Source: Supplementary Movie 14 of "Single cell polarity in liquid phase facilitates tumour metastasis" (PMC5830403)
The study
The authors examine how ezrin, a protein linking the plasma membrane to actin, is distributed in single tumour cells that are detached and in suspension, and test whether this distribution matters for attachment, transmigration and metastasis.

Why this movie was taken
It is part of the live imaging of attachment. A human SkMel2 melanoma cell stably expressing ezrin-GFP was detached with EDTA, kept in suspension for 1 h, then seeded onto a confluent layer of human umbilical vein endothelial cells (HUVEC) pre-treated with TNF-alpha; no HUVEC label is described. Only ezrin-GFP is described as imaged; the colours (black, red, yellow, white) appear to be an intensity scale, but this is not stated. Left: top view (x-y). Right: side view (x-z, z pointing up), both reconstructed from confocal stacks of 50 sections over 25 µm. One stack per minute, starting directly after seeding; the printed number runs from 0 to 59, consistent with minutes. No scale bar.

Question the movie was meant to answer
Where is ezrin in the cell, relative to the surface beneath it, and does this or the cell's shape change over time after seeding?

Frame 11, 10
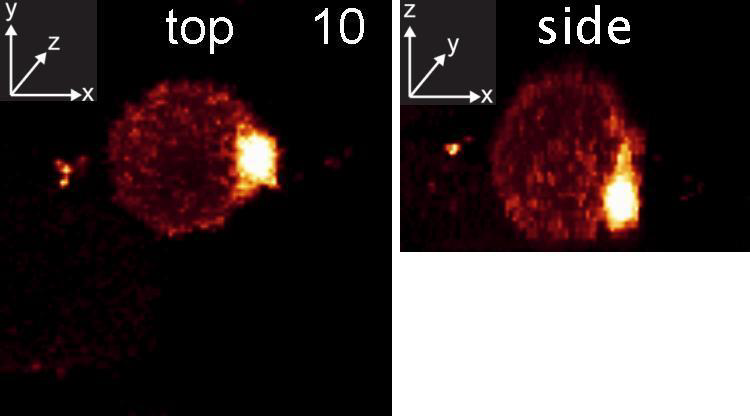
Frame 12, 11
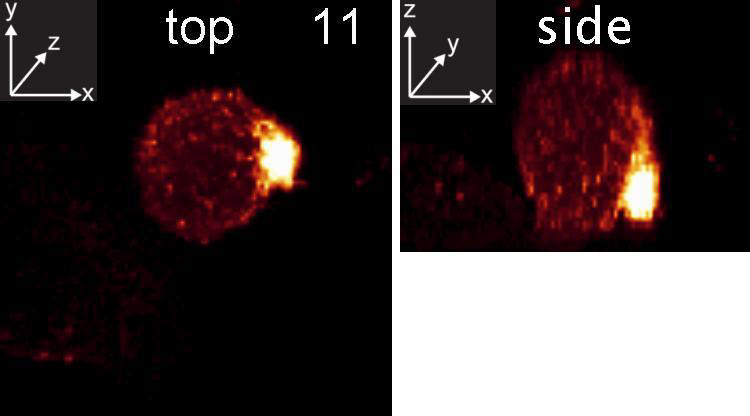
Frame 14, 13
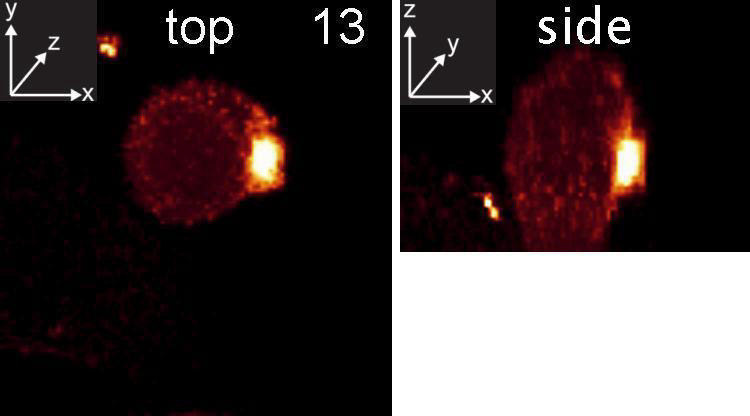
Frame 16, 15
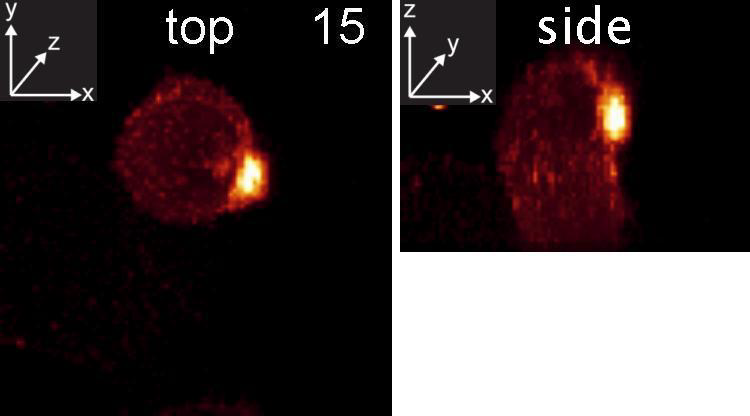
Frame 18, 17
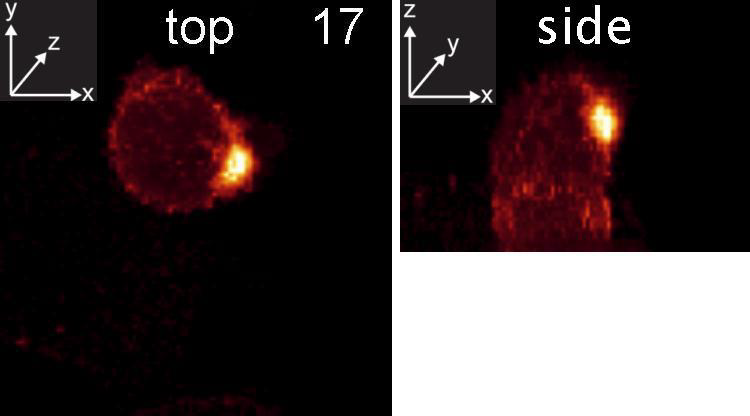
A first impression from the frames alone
The ezrin pole leaves the presumed contact and climbs while the cell base broadens, before any spreading sheet. Frames: the cap goes from low on the flank (clock 11) to mid-height (13) and the upper third (15-17). The cell top stays roughly level and the underside widens from a narrow foot to a column as wide as the body. Known: cortex can flow away from a new adhesion site, and apical actin/ERM buds are reported in other spreading cells. Inference: the first bonds may relax the lower cortex so that contraction drags the cap upward, making the pole's upward position a result of attachment. Rolling of a loosely held cell, which stops once the base is bonded, remains open and would be passive.

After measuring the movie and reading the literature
Ezrin cap climbs the flank during attachment
In the one tumour cell filmed here, an ezrin-rich cap rises from low to high on the cell's side in about four minutes as the cell settles on blood-vessel lining cells; the paper already reports this rise, and the movie cannot tell whether the cap moves over the cell or the whole cell turns.

The decisive test, following landmarks on the opposite flank, failed: matches were weak and inconsistent, and so was the control on late puncta. Contact imaging, myosin inhibition and a non-adhesive surface in side view are not available. The mechanism is therefore untested.

What is seen, in one cell: a melanoma cell with one ezrin pole settles on endothelium. The pole stays low on the flank to clock 11, then rises from 0.26 to about 0.69 of the cell's own height by clock 15 and stays near 0.7. Since it moves relative to the cell's own top and bottom, stack drift does not explain it. Over clocks 11-17 the foot widens from 83 to 125 pixels while the body narrows to about 130. A faint sheet appears at clock 16-17.

Two details change the first reading. At clock 11 the cell lies higher in the stack, and at clocks 8-10 the same plane was 121-135 pixels wide, so the narrow foot is partly newly revealed. And the pole leads: by clock 13 it has made some 40% of its rise, the foot some 17% of its widening. That does not suit broadening as the driver.

Other movies. A pre-existing pole climbs in two of three side-view movies that start with one: this cell and Movie 13 on plastic. In Movie 13 protrusion and a wide base come first, so the proposed order holds in one of two. In Movie 12 the pole stays at about a fifth of cell height for over 20 minutes and reaches only a third. In Movie 15 the pole forms high while the foot is narrow.

Flow or turning? No-slip rolling should carry the cell 65-80 pixels; from clock 11 to 17 it moved about 18 to 40 pixels depending on the reference, less from clock 10, and in the direction rolling predicts. The pole had also jumped by up to 30 degrees in a minute before the climb. These speak against a purely cortical movement. Movie 13's climb over a wide base speaks for it, in one other cell. I leave the two about even. Cortex relaxation by first bonds is inference.

Already known? Yes. The source paper reports the reorientation, scores it on HUVEC and plots this very cell in Fig. 5e with an arrow along the climb. Apical actin and moesin domains in spreading cells are also described (PMC3426669). What is left is a timing detail in one cell, with low interest.

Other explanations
1. Turning of a loosely held cell, by pivot or rolling with slip, ending when the foot bonds: about 40-45%. For: direction of displacement, azimuth jumps, the lift and narrow foot at clock 11, the cap leading the foot. Against: displacement is below the no-slip value. 2. Strict no-slip rolling: about 5%; 13-40 px seen against 65-80 expected. 3. Stack or focus drift: not the cause of the climb (cap moves relative to the cell's own height), but contributes to the narrow foot at clock 11. 4. Dissolution low and reassembly high: about 5%; one compact spot moves in 13-27 px steps with no second spot. 5. Foot broadening as the driver: weakened, not excluded. Cap leads here (1 cell); in Movie 12 (1 cell) the pole stays at 0.18-0.25 of height for over 20 min with a stable base, then 0.27-0.33 at the end, but the pole itself may be the contact; in Movie 15 (1 cell) the pole is at about 0.7 with a narrow foot, but it formed there.

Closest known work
Nearest: PMC5830403 (source, opened in passages, Fig. 5 viewed): same cell, same climb. Left over: minute-scale timing of the climb against the foot in 1 cell. PMC3426669 (opened, passages): many cell types form an apical actin/moesin bud during spreading; there it forms, here a pre-existing cap relocates. PMC6744547 (opened, passages): same group's view that polarised cells need only couple an existing pole; cites a moesin cap in melanoma cells on early adhesion with RhoA/myosin II contractility; rolling versus flow not addressed in the passages read. PMC12849310 (abstract opening only): retrograde cortical flow in detached Dictyostelium, no attachment.

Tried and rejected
Fixed-threshold foot widths were too noisy; half-level widths used instead. Two runs gave no output, one failed. Opposite-flank and top texture tracking failed, and its positive control was weak, so its failure says nothing about rotation. Neighbour registration was poor (r 0.37-0.81) because the neighbour spreads. Heights in Movies 13 and 15 use a top estimate partly clipped by the label mask, so fractions there are approximate. Movie 4 (non-adhesive) was opened but is described as 2D projections and cannot give cap height; not analysed. Searches for rolling versus flow of a cap found no direct match.

